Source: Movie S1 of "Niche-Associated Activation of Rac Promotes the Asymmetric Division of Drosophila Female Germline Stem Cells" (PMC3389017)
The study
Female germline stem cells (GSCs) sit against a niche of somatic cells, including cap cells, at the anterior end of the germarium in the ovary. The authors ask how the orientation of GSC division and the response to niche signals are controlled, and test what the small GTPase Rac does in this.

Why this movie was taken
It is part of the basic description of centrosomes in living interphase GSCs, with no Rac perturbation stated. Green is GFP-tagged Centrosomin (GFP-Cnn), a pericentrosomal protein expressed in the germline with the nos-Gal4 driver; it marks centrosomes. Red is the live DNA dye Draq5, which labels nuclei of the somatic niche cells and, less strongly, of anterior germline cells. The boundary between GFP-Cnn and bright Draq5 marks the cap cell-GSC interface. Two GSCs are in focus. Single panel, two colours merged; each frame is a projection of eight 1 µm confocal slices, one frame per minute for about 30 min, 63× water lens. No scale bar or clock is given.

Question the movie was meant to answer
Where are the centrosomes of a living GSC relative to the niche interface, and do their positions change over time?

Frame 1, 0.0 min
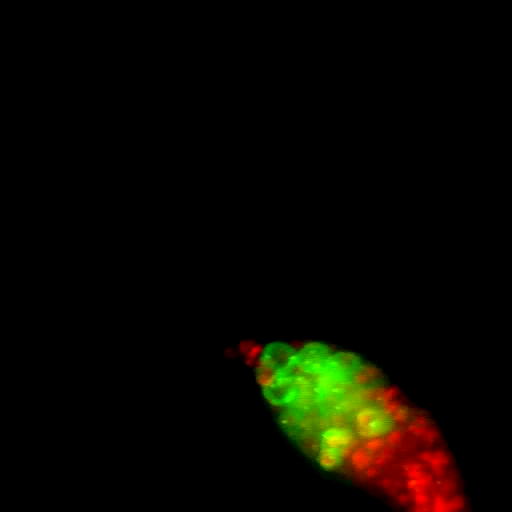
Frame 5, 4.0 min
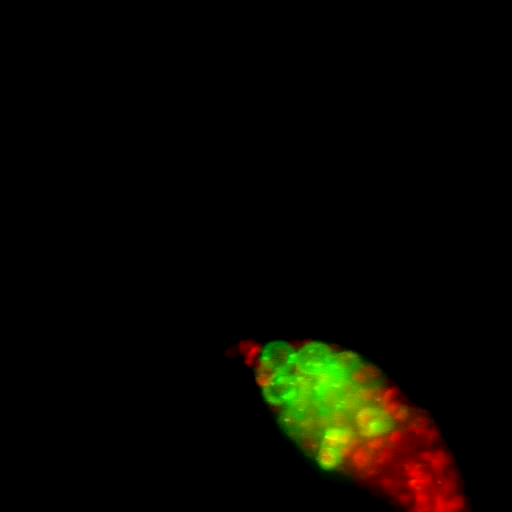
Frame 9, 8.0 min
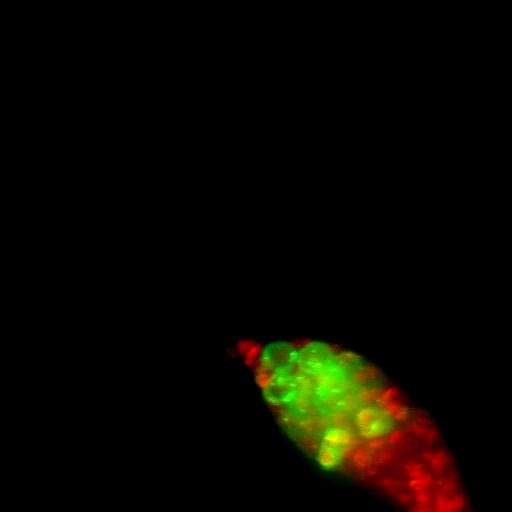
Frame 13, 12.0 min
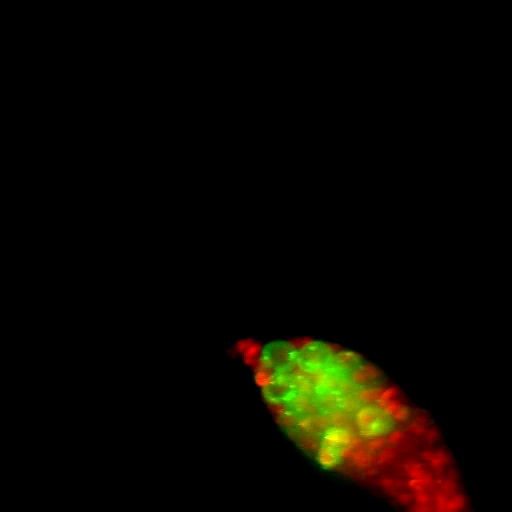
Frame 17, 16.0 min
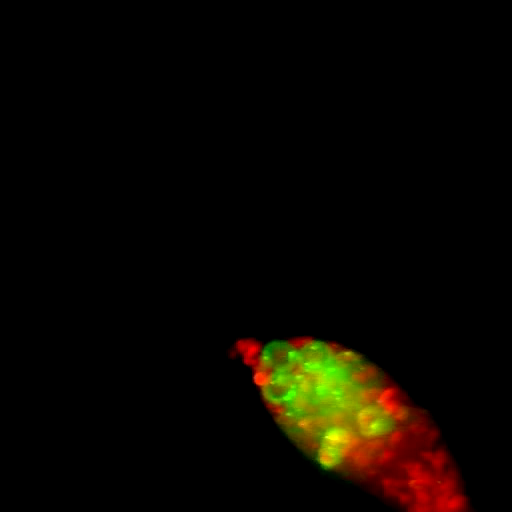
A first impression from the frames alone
One centrosome candidate stays at the niche while its possible partner slides around the nucleus and parks. Seen: the niche-side focus hardly moves for 29 min. The second spot slides posteriorly along the nuclear margin by about a quarter of the cell's width, mostly in the first minutes, stops near 11 min and stays still. Nearby foci do not follow it, so the tissue did not carry it. Known: other live imaging describes interphase centrosomes in these cells as mobile and randomly placed until shortly before mitosis. Inference: the two centrosomes of one interphase GSC may differ in mobility, with the niche-side one restrained and the other transported and then captured. The move-then-stop course suggests a change of state rather than steady diffusion. Ownership of the moving spot is uncertain, because the projection can overlay a neighbour.

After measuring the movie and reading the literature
One centrosome stays, its partner slides away
In one living fly ovary stem cell, one centrosome stays beside the niche while a second spot slides around the cell and slows almost to a stop, which is what the authors made this movie to show.

Some needed tests cannot be run. The movie is a projection without a membrane or centriole-age marker, so which cell owns the moving spot, its depth and which centrosome is older stay unknown. No cause was tested.

What is seen is clear in one cell. In the lower germline stem cell a small Centrosomin focus stays beside the cap cell while a second slides along the nuclear margin away from the niche. After drift correction by foci outside the pair, the second moves 7.5 px and the first 1.5 px, whichever reference is left out (7.1 to 8.2 against 0.8 to 2.1). The kymograph is one continuous trace from about frame 2. The movement is directed (sign-flip p about 0.01) and slows after about 11 min (p about 0.02), though both tests use one track and choices made from it.

The first reader's wording needs narrowing. The niche focus moves about 2 px. The second focus slows rather than halts: most later steps still go forward, and an exponential course fits better than a sharp stop, only modestly so after drift correction. A change of state, transport then capture, is not shown.

A general rule that niche-side centrosomes are restrained is not shown either. The large slide is in 1 of 3 pairs. In the upper cell of this movie the niche focus moved more than its partner (3.7 against 2.4 px) and the axis turned 9 degrees. In Movie S2, the authors' stable example, the axis turned 4 degrees and the foci moved 0.3 and 1.5 px. So the measurement separates the moving pair from the stable one, but two pairs give no support for unequal mobility beyond a pixel or so, one of them in the wrong direction.

The observation is the stated purpose of the movie. Its legend says one centrosome is at the niche interface while the other moves toward the posterior. Figure S2 arrows the same two spots and the starting point; Figure 1A draws the migration; Figure 2 counts it in fixed cells; the text reports it in 35% of 20 live cells. A 2021 study (PMC8489027) followed ten cells before mitosis and found the anterior centrosome gradually restricted while the posterior moved further and faster, though it disputes constant niche association in interphase.

What is left is small: a slowing curve I did not find plotted, and a sweep of about 28 to 34 degrees around trial centres against the stated 10 to 15, with centre and depth unknown. From one projected cell whose focus or dye brightness changes, neither carries weight.

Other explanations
(1) The spot belongs to a neighbour, or moves in z under the projection: about 12%. For: it starts in the bright band between cells, ends touching a bright Cnn mass, and brightness shows focus or dye change. Against: by eye it follows the nuclear margin. Not testable without the stack. (2) Whole-cell rotation or deformation: about 5%. For: the niche spot turns about 8 degrees in the same sense, and the upper pair turns 9 degrees. Against: the Cnn mass on the same margin moves 0.8 px; the separation angle still grows 18-24 degrees from frame 2 over four trial centres. (3) Identity swap: about 3%; the kymograph is continuous, only frame 1 is weak. On mechanism: a random walk with equal-sized reversible steps fits poorly (p about 0.01, one track), but confined relaxation, slowing transport and transport-then-capture are not told apart.

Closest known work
PMC3389017 (opened): same movie, cell, spots and conclusion; nothing in the observation is left as new. PMC8489027 (opened): live female GSCs, n = 10, before mitosis; the anterior centrosome gradually restricts its movement while the posterior moves further and faster to its final position. Same difference in mobility, quantified; differs in stage, and it disputes constant niche association in interphase. PMC1971134 (opened): fixed female GSCs, random interphase positions; cites a niche-anchored mother and mobile second centrosome in male GSCs. PMC4391501: word search only, no match, not used. Left as new: only the slowing curve and a possibly larger angle in one cell.

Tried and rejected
Circle fit of the cell outline was unstable (radius 12 to 44 px), so angles use four trial centres. Whole-field registration printed nothing. First views fell on a black part of the frame. A search for a female GSC centrosome-inheritance paper found no open copy. My first report called the upper GSC a clean stable contrast; a check does not bear that out, and I withdraw it.

